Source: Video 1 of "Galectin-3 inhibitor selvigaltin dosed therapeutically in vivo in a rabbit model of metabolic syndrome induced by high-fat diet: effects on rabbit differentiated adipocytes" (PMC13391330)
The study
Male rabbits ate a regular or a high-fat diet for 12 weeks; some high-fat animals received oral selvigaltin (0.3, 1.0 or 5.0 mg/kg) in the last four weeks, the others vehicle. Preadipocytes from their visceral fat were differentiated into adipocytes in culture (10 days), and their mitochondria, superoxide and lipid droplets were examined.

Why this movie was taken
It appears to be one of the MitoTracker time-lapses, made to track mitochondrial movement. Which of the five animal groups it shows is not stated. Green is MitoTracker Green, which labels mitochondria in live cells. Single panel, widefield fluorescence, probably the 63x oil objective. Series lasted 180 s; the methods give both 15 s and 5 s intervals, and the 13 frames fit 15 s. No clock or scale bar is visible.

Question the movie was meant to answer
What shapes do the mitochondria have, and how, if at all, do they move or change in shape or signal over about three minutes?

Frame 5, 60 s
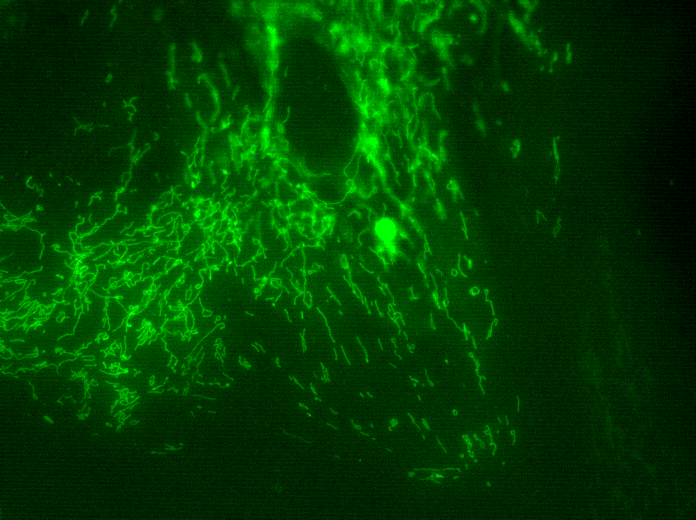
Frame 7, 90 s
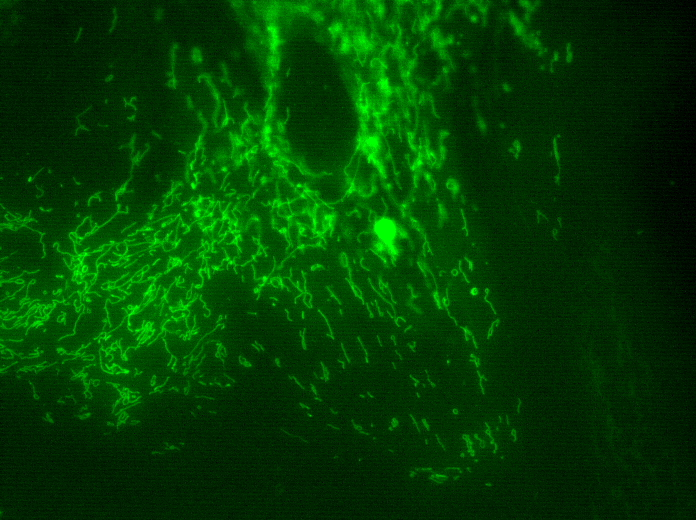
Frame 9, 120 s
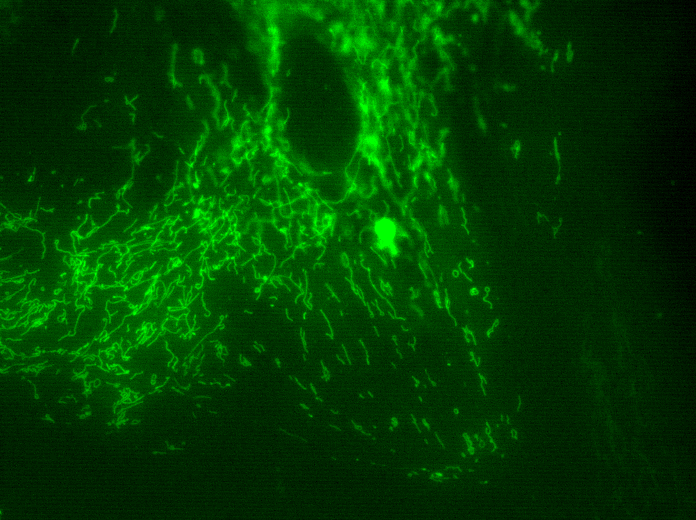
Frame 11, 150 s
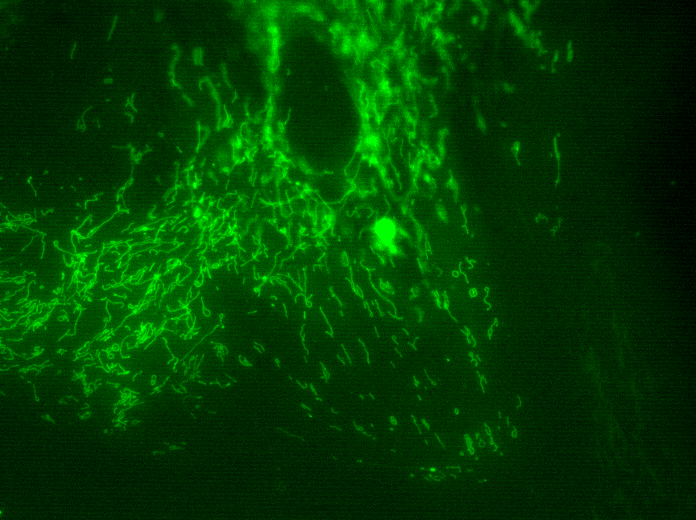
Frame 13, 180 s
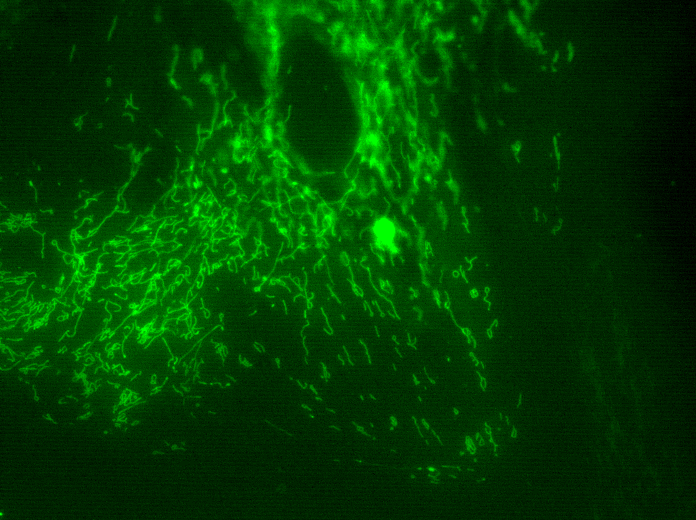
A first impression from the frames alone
One mitochondrial ring condenses to a filled body within one 15 s interval while a nearby ring stays open. Seen: the ring is hollow at 75 s and a compact bright body by 90 s, without loss of MitoTracker Green signal (earlier note). It later loosens with small dark gaps, but no single clean hole returns, and its neighbour stays ring-shaped. Known: rings can be self-fused tubules, curled tubules or indented spheroids, and ring or blob forms are linked to stress in other cells. Inference: a local, all-or-none shape switch (coiling, twisting or matrix condensation) would fit better than a field-wide osmotic or focus change, because the neighbour does not follow. Tilt of a cup-shaped mitochondrion remains possible.

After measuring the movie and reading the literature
One ring mitochondrion, probably coiled, tightens then loosens
In one cell, one of two isolated ring-shaped mitochondria lost its hole between two pictures about 15 seconds apart and then loosened into a body with small gaps, probably because a thread wrapped more than once around rearranged its loops, although the cause was not tested.

What cannot be tested comes first. There is no z-stack, no faster series and no reporter of potential, calcium or superoxide, so the mechanism is inferred. It is one event in one cell: of two clean isolated rings, one fills.

The event itself is real. The ring is hollow in frames 1-6 and compact in frame 7, nominally 15 s later. Its central signal rises from 24-35% of the bright rim to 76%, while the neighbouring ring stays at 21-40%. Drift is small, brightness flat and sharpness constant, so a field-wide focus or exposure change does not explain it.

The dye is nearly conserved (7581 before, 7763 after) while the footprint shrinks from 82 to 60 pixels; from the next frame it is 69-78 pixels. Two cautions apply: one frame dips by about 9%, and the radius of gyration does not fully recover. So this is mainly redistribution within one organelle.

It was probably never a plain single ring. Per length of rim it carries 325-361 signal units, against 184-219 in the neighbouring ring and 175-195 in another single loop. One side is brighter before the event, and later an internal strut with several gaps appears. A tubule wound more than once, tightening and relaxing into another fold, explains these together. Against it, even the dimmest part of this rim is about 30% brighter than the neighbour's, so a thicker tubule may account for part of the excess, and straight rods vary twofold.

Nearby, a tailed loop fills and partly reopens. In Video2-5 loops form, fold and open, but 0 of 4 movies show a clean ring that fills; one knot in Video2 becomes a blob. The first reader's "coiling, twisting" option is therefore favoured. "All-or-none" is not supported, because the body loosens step by step. "Matrix condensation" is less likely but untested. A rigid tilt is disfavoured because both axes shortened; a deforming cup is not excluded.

The searched passages and Figs 2-4 of the source paper give length, speed and cristae, not ring behaviour. The nearest work opened, PMC12377718, shows lassos and donuts forming, breaking and re-forming in live cells; PMC5762872 warns that apparent rings may not have a hole. What remains new is one example in a rabbit adipocyte culture of unknown treatment group. Interest is low.

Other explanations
1. Non-rigid out-of-plane fold or turn of a thick-walled ring or cup (about 17%). For: one bright side and a crescent in f7. Against a rigid tilt: the long axis should stay near 11 px and the body should look like a bar; instead both axes shortened and it stayed round. A cup that deforms is not excluded.
2. Matrix condensation, transient contraction or rounding into a spheroid (about 10%). For: fast, local, nearly conserved dye, brighter rim than the neighbour, and incomplete recovery of the radius of gyration. Against: area is back to 69-78 px from the next frame and struts with several gaps follow. No reporter, so untested.
3. Focus, drift, osmotic or display artefact (about 1%). Against: the neighbour stays open, sharpness is constant, and defocus would enlarge the body.
4. A second mitochondrion moving into the hole (about 2%). Against: no incoming object is seen and the signal in f7 is only about 2% above f6.

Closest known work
Nearest: PMC12377718 (opened in passages). Live gastric epithelial cells, 5 s frames for 10 min: lassos form within about a minute, break and re-form, sometimes become donuts; blobs also occur, and lassos are not condition specific. Same: fast traffic among tubule, lasso and donut shapes. Different: cell type and hypoxia/RHOA setting; in the passages read no ring fills by recoiling. What is left as new: one example in a rabbit adipocyte culture of a ring that fills and loosens in place.
PMC5762872 (opened in passages): uncoupled mitochondria become indented spheroids that look like rings within 10 min. Same: apparent rings may lack a through hole. Different: drug-induced and widespread.
PMC10997448 (review, opened in passages): cites Ahmad et al. for reversible tubule-to-donut change under ROS. Different transition.
PMC12162348 (abstract only): galectin-8 gives donut-shaped mitochondria in kidney cells.

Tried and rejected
The first ring scan printed nothing. Its rewrite found the target in 4 of its 6 hollow frames and the neighbour in only 3 of 13, and failed on Video3 (RGBA), so its low counts are not used as absence; galleries were viewed instead. These show only the best-scoring candidates (12 in the main movie, 5 in each other movie), so rates are not measured.
Skeleton length failed because the skeleton collapses when the hole closes. The first turn estimate (1.6-1.9) used a few hand-picked tubules that gave 127-245 per px; it was replaced by a test against simple rings, which supports excess material but also shows a brighter rim. The control failed on the small loop at (486,292), where the centre was misplaced, so that loop is not used. Neighbour totals in a check were contaminated by nearby tubules; a check gives 2869-3474.
The 15 s interval is inferred from 13 frames in 180 s; the methods also state 5 s.

